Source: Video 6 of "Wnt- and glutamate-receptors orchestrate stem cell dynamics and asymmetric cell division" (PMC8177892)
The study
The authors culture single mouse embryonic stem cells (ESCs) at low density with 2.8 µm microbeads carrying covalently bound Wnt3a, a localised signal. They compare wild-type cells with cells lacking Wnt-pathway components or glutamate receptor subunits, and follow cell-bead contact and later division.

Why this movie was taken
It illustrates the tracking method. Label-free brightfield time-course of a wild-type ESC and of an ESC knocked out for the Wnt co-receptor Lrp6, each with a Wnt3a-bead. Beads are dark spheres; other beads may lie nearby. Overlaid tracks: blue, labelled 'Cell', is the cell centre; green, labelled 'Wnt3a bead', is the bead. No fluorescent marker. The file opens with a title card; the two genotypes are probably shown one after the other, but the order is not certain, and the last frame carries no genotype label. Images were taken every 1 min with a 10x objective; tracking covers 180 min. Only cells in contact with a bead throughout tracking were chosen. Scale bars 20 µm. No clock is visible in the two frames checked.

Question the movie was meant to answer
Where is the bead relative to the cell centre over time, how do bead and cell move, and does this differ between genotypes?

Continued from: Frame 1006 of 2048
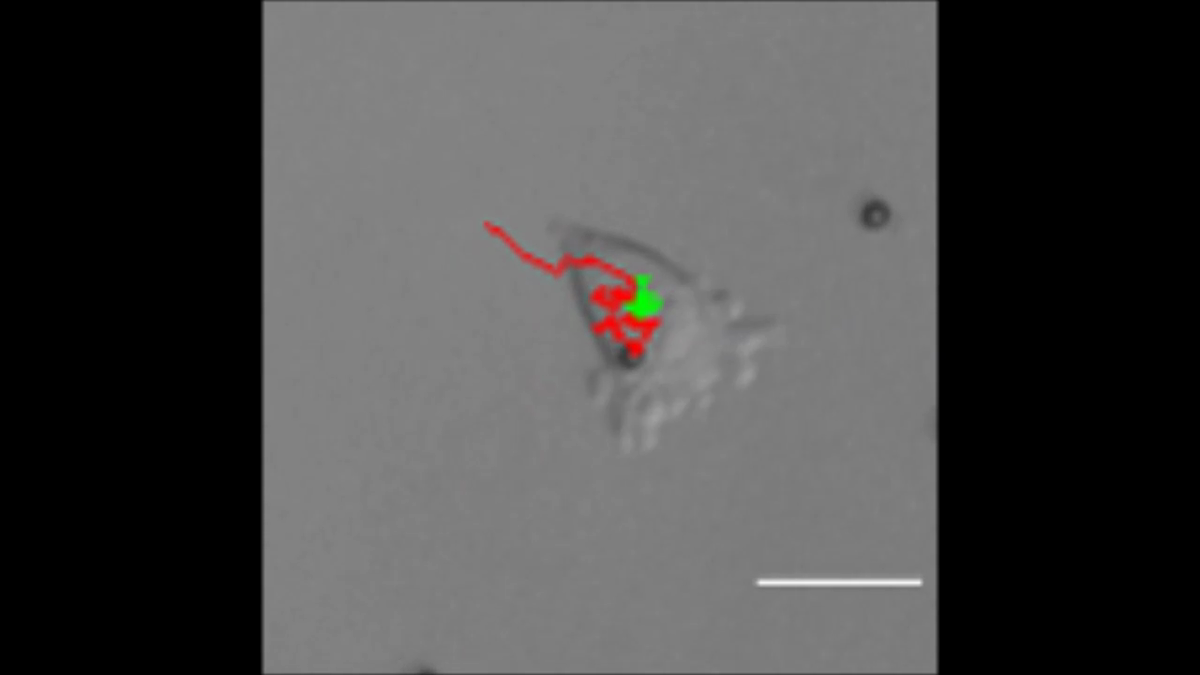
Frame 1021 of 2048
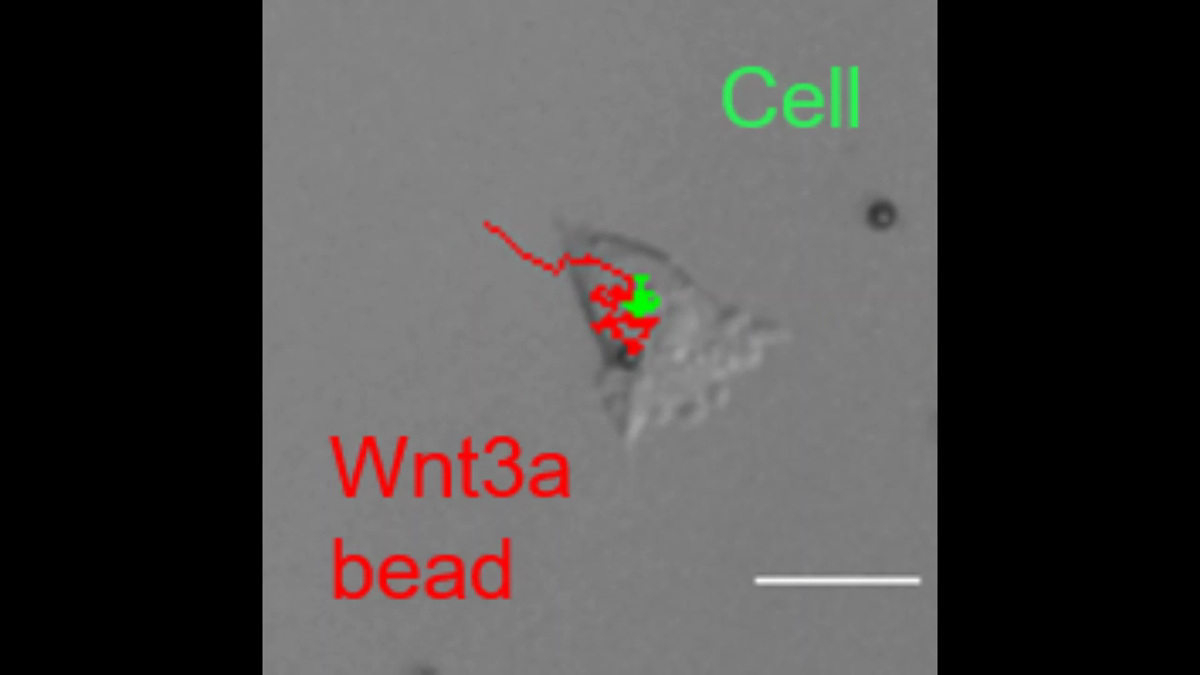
The wild-type ESC ends its sequence still holding the Wnt3a bead off-centre, about 5–6 µm from the tracked cell centre compared with about 20 µm at the start. The labels confirm that the long track belongs to the bead and the compact one to the cell. Retrieval therefore dominated the bead's early movement, followed by wandering at the cell body without visible loss or division.

The last real change was at the ruffled margin: rounded lobes gave way to finer ruffles, and the corner beyond the bead sharpened into a point with a faint thin extension. Actin-rich membrane there was probably pulled taut between adhesions, and the bead, close to the base of this corner, barely moved with it. After that the image is a held final time point rather than stable anchoring. This is the baseline for the Lrp6 knockout, and it cannot show whether Lrp6 was needed for retrieval.

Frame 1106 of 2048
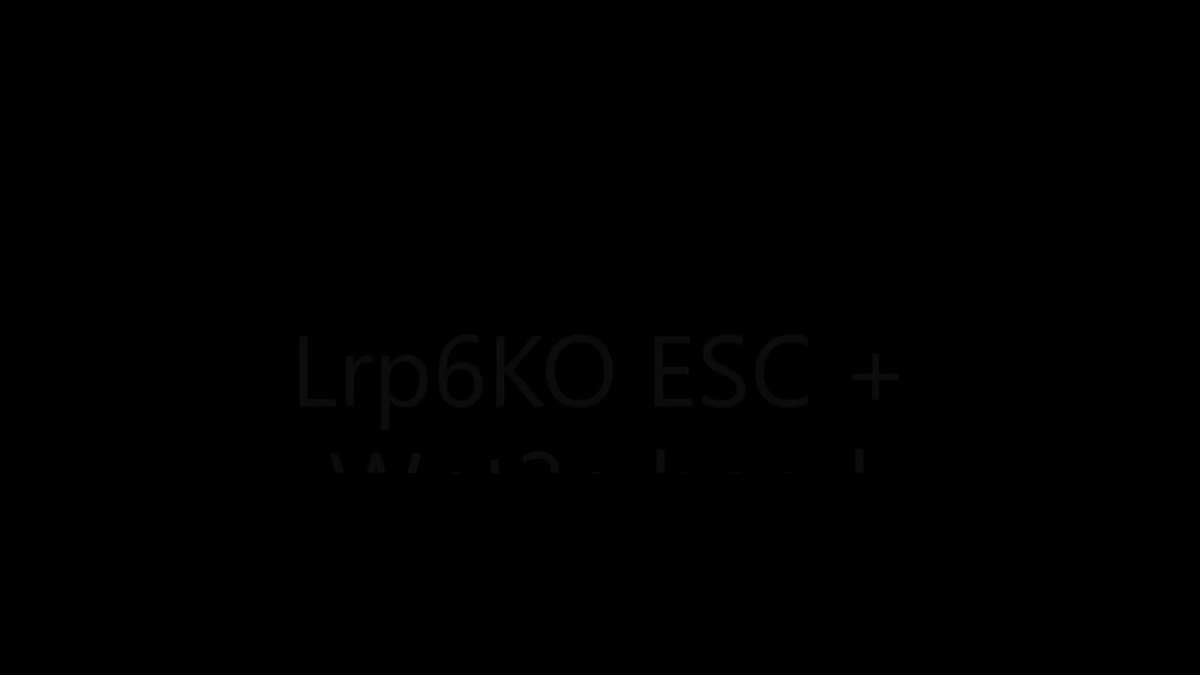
The movie now turns to the Lrp6-knockout ESC: the wild-type cell stayed unchanged until its sequence ended, as expected for a held last image, and a faint card names the knockout with its Wnt3a bead. No knockout cell is visible yet, so its behaviour is still unknown.

This cell should still have Frizzled, which from other work binds Wnt3a directly, as well as Lrp5. Loss of Lrp6 should therefore weaken assembly of the full receptor complex and β-catenin signalling more than it prevents the bead from being touched or held. The actin machinery that moves beads and shapes the margin is probably present too.

The wild-type cell suggests two separate comparisons: fast retrieval along a process, and later wandering over the cell body. If the knockout's bead already sits on the body at the start, only the second can be compared fairly.

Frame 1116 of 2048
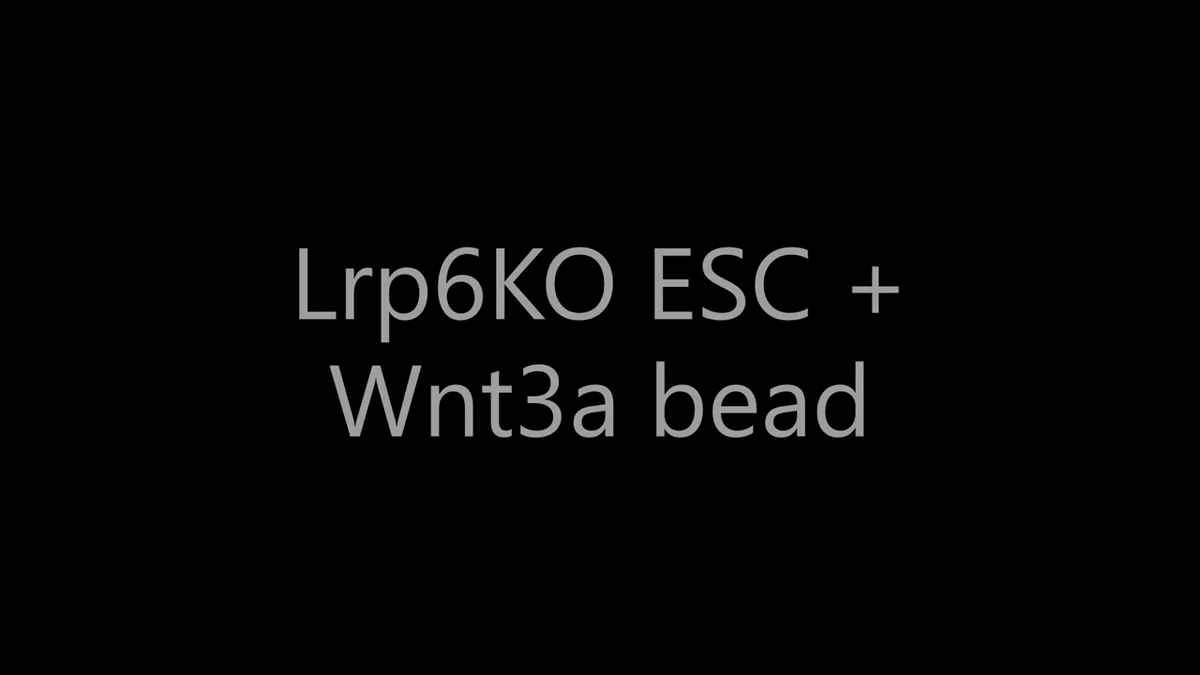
The Lrp6-knockout ESC is still out of sight; the card naming it and its Wnt3a bead is still brightening, so nothing can yet be said about its behaviour and no experimental time has passed.

The genotype does affect how its bead track should be read. Because Lrp6 is missing permanently, the cell has grown without it and may have adapted. Lrp5 remains, but in earlier work it was not required for ESCs to recruit Wnt3a beads, whereas loss of Lrp6 both reduced recruitment and shortened the cytonemes [PMC7132109]. Any difference could therefore come from weak receptor engagement at the bead or from a longer-standing change in adhesion, shape or motility. The cell's own track helps here: a bead that moves unusually beside a normally behaving cell would point to the contact itself, whereas altered crawling or spreading would suggest a broader effect. Even the first reading would remain a guess from one cell.

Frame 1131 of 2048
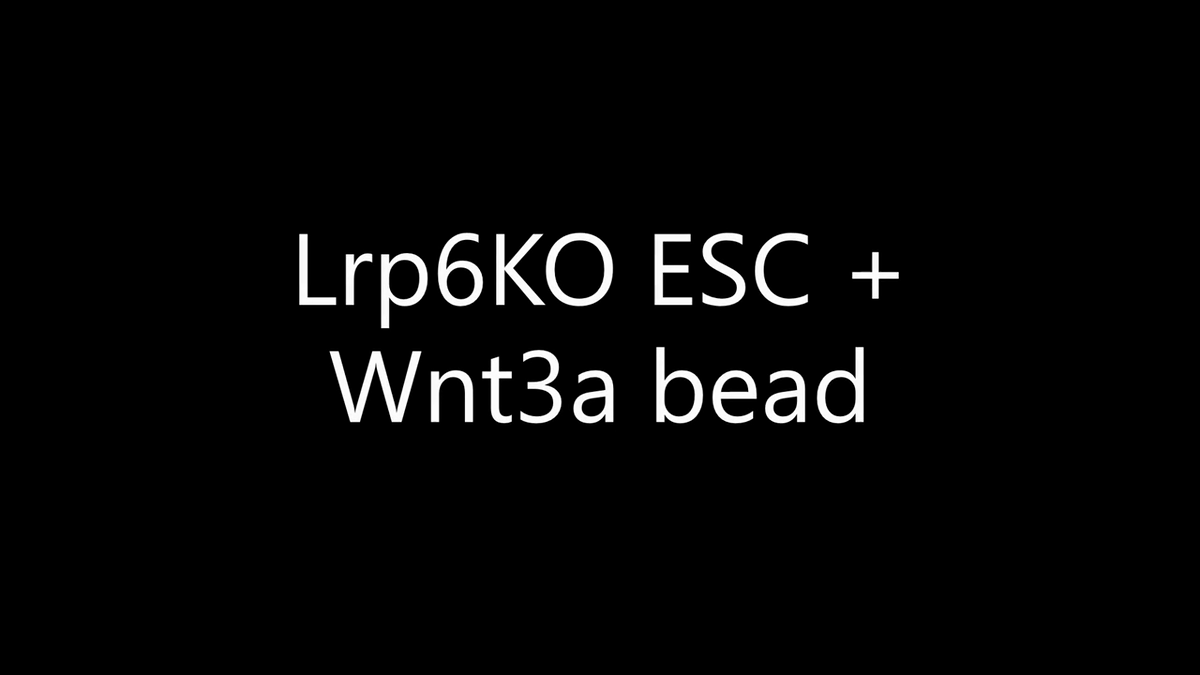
The Lrp6-knockout ESC has not appeared yet; its title card has only now reached full strength. No experimental time has passed, and nothing about the knockout's behaviour can be inferred.

The wider study does suggest one more way Lrp6 loss might act, because it also compares cells lacking glutamate receptor subunits. In earlier work, 72% of ESCs showed local calcium transients where a cytoneme held a Wnt3a bead, against 24% with inactivated beads, and blocking AMPA/kainate receptors or losing both Lrp5 and Lrp6 reduced both the transients and bead recruitment [PMC7132109]. Calcium can regulate actin and myosin within seconds to minutes, fast enough to influence the pulling seen in the wild-type cell, whereas β-catenin-driven transcription would be too slow for the earliest steps. If Lrp6 alone helps start this response, the knockout might touch its bead yet pull on it poorly. That last step is a guess for this cell, and brightfield reports neither calcium nor receptor activity.

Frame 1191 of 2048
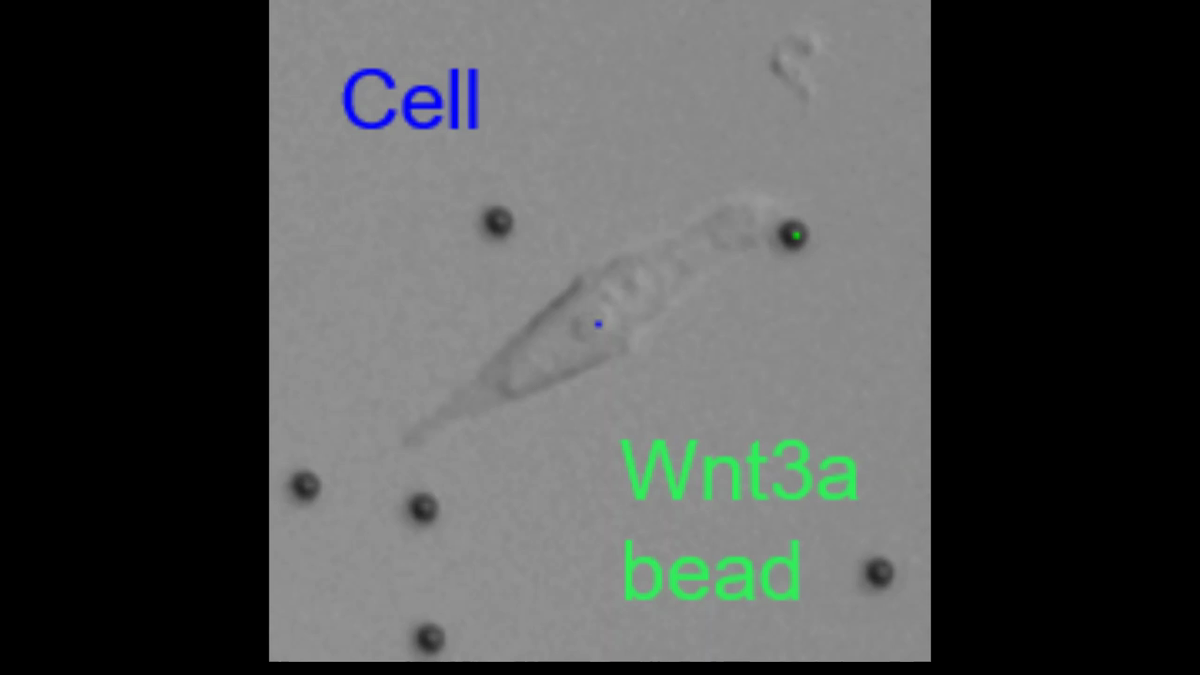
The Lrp6-knockout ESC can still send a long process toward a Wnt3a bead. The cell is a narrow spindle, about 50–55 µm from tip to tip. One arm widens into a flattened lobe beside the tracked bead, and a faint membrane edge seems to close most of the remaining gap. The opposite arm tapers to a thin tail that stops short of another bead.

The bead lies about 26 µm from the cell centre, farther than the 20 µm at the wild-type start, so both retrieval and later wandering can be compared, but not from equal distances. The bead-facing arm is broader than the wild-type cell's slender processes, and probably holds cytoplasm as well as actin. That could reflect cell-to-cell variation rather than Lrp6 loss. Frizzled, Lrp5 or general adhesion might provide the contact. Neither track has lengthened, so whether this cell can pull the bead in remains open.

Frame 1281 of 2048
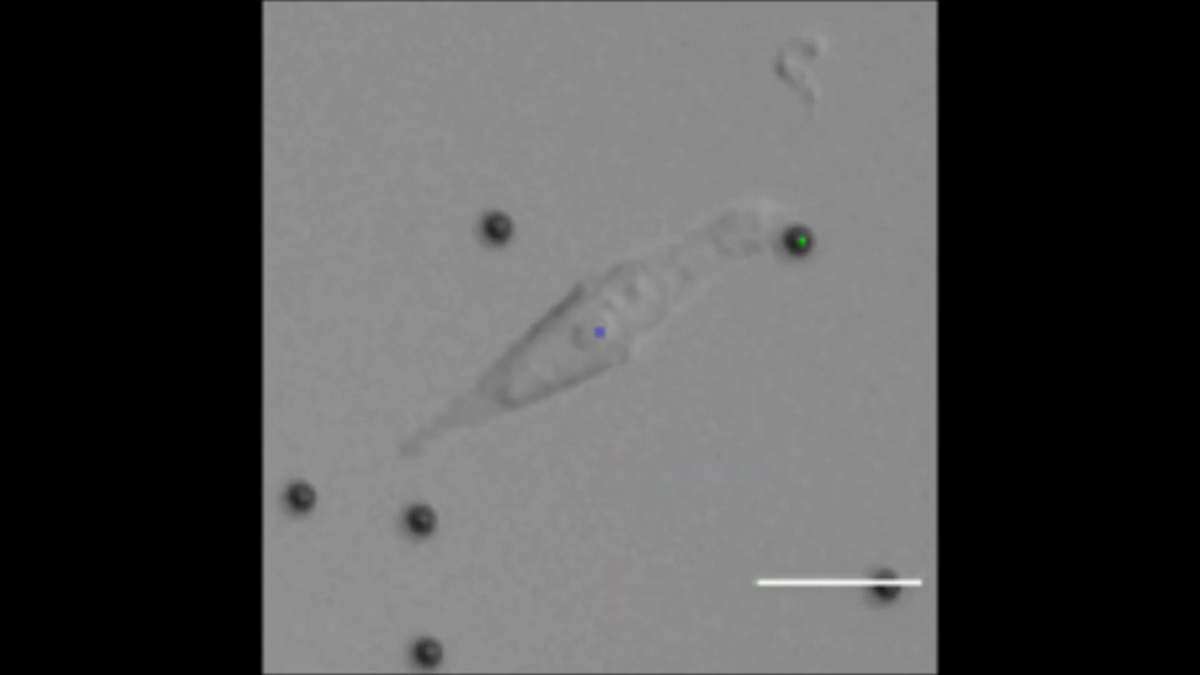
The Lrp6-knockout ESC has not visibly changed its grip or shape: the bead-facing lobe, the tapered tail and the bead keep the same arrangement, and the small apparent shifts match a slight enlargement shared by all the beads. As with the wild-type cell, this is the opening time point held still, so it says nothing about how firmly the knockout anchors its bead.

Losing Lrp6 does not prevent this cell from having a long arm beside a Wnt3a source. In earlier work, Lrp6-knockout ESCs made cytonemes in near-normal numbers but on average shorter than wild type, about 21 against 30 µm at their longest [PMC7132109], so a long arm fits within a shifted, overlapping range. Bringing the bead to the cell centre would require a longer pull than the wild-type cell needed, through shortening of this arm or rearward actin flow, so retrieval should be compared with that 26 µm start in mind.

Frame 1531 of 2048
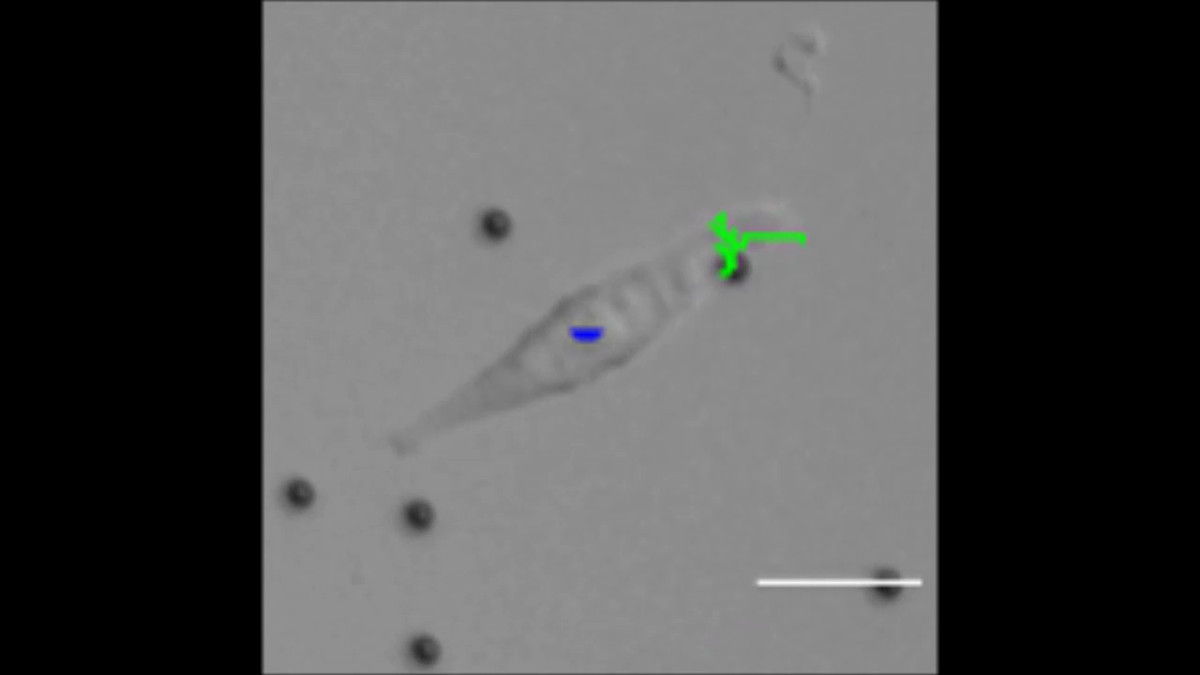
The Lrp6-knockout ESC pulls its Wnt3a bead inward but does not bring it near the cell centre. In the first few minutes its flattened lobe spread forward around the bead; the bead then ran about 10 µm along the arm over roughly 10 min, fastest at the start, about 2–3 µm per one-minute image. The cell centre shifted only about 2 µm and other beads barely moved. Thin membrane persisted beyond the bead, so the whole arm did not simply shorten; rearward actin flow probably carried the bead along its surface. The initial pull therefore does not strictly require Lrp6, although earlier work found that losing Lrp6 lowers the share of cells that recruit a bead [PMC7132109].

Inward progress then stalled. The bead crossed the arm near the base of its flattened tip, shifting about 7 µm to the opposite edge and back, while staying about 19–23 µm from the cell centre. The wild-type bead had reached the cell body. Weak coupling to inward flow could explain the stall, but so could this cell's longer arm. Meanwhile the tip lobe shrank and spread again, and the tail stayed in place, so the cell is remodelling its edge without net crawling.

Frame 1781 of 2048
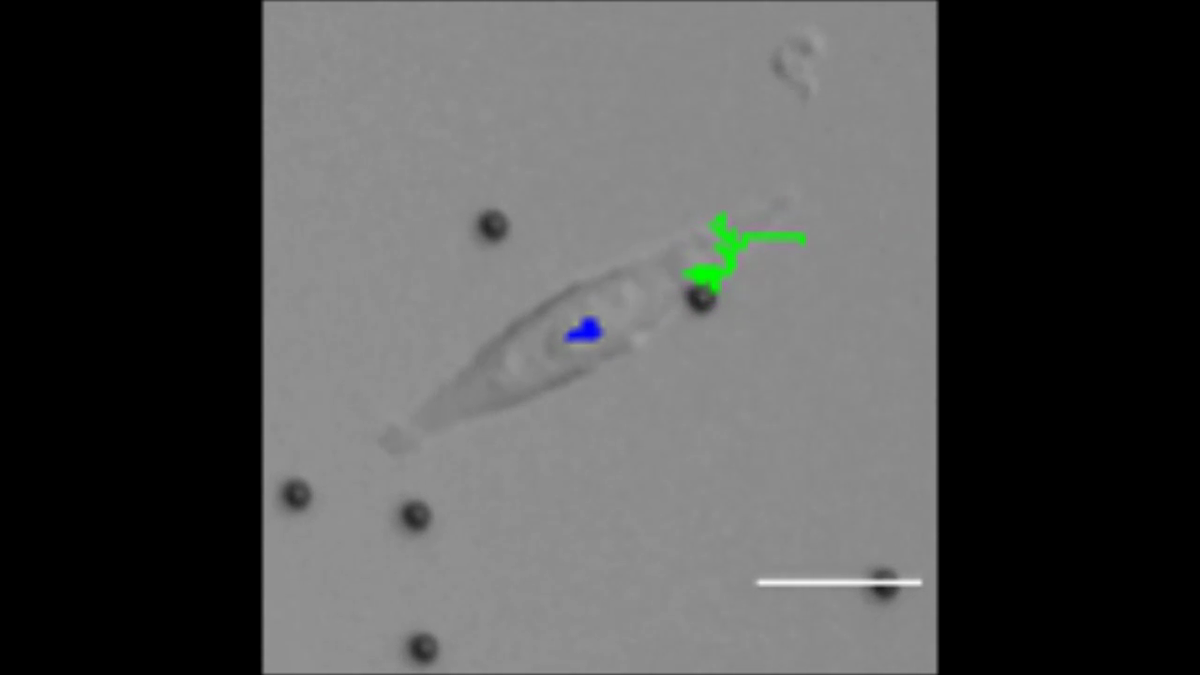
The Lrp6-knockout ESC moves its Wnt3a bead inward again, ending the stall, but the bead still stops short of the cell centre. It first moved about 5 µm to the base of the arm, roughly 15 µm from the cell centre. It then slipped back out to about 18 µm, hovered at 16–18 µm along the arm's lower edge, and is now back close to its innermost distance. The cell centre stayed within a patch about 4 µm across and the other beads held their places, so the early step was mostly movement along the cell. Intermittent rearward actin flow, with the contact slipping between pulls, could produce this.

The cell's far arm spread a fresh lobe at its tip as the bead moved in, then thinned as that lobe withdrew. The opposite tail carries a small flat pad that spreads and shrinks repeatedly without the tip giving way. Contact there probably helps keep the spindle stretched, without net crawling. The wild-type bead reached the body; whether Lrp6 loss or this cell's longer shape makes the difference remains unresolved.

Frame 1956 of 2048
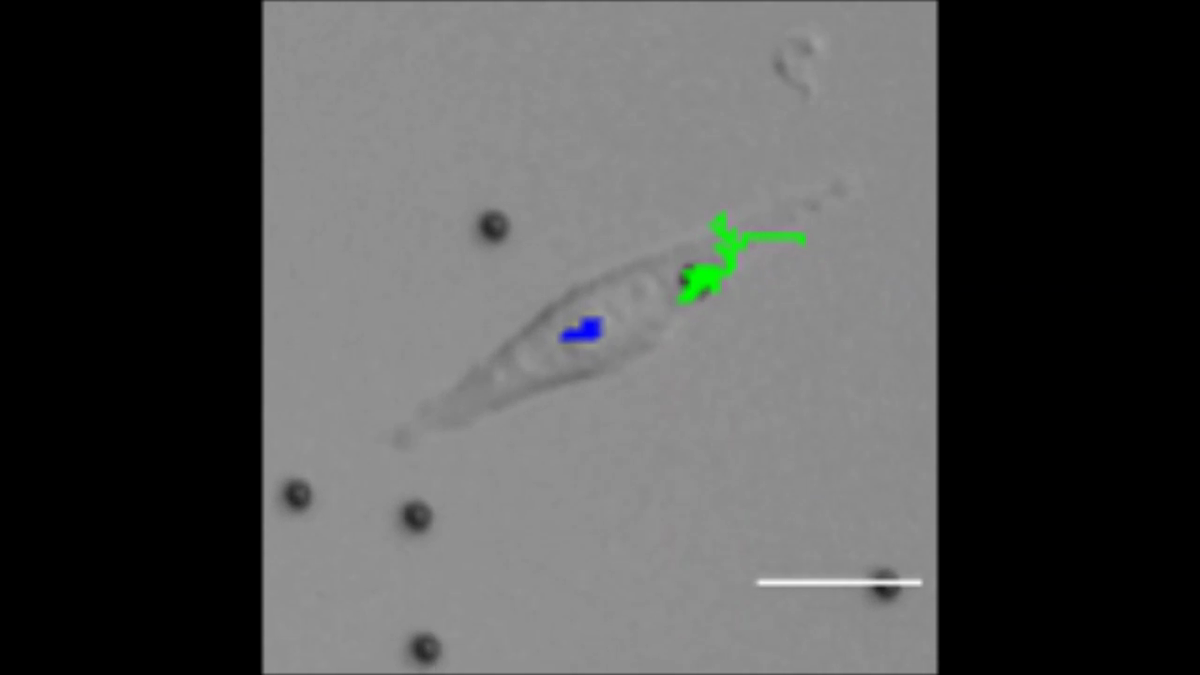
The Lrp6-knockout ESC now extends its far arm well past the Wnt3a bead without taking the bead along. A small lobe re-formed at the arm's tip, then advanced about 8 µm as the arm became long and thin; by now it is faint and beaded, probably starting to withdraw. Actin-driven outgrowth at the tip is therefore largely uncoupled from the contact, which stays near the base of the arm.

The bead moved only a few micrometres, creeping in to about 13 µm from the cell centre, then shifting outward and across the arm to about 15 µm. The cell centre hardly moved, so no sustained inward pull developed. This fits weak or intermittent coupling to rearward flow, although a local barrier at the arm's base is also possible.

Short ruffles appeared on both flanks of the body and vanished, while the tail's pad shrank with its tip still in place. The cell is remodelling its edge actively, so general loss of motility is an unlikely reason for the bead's stall.

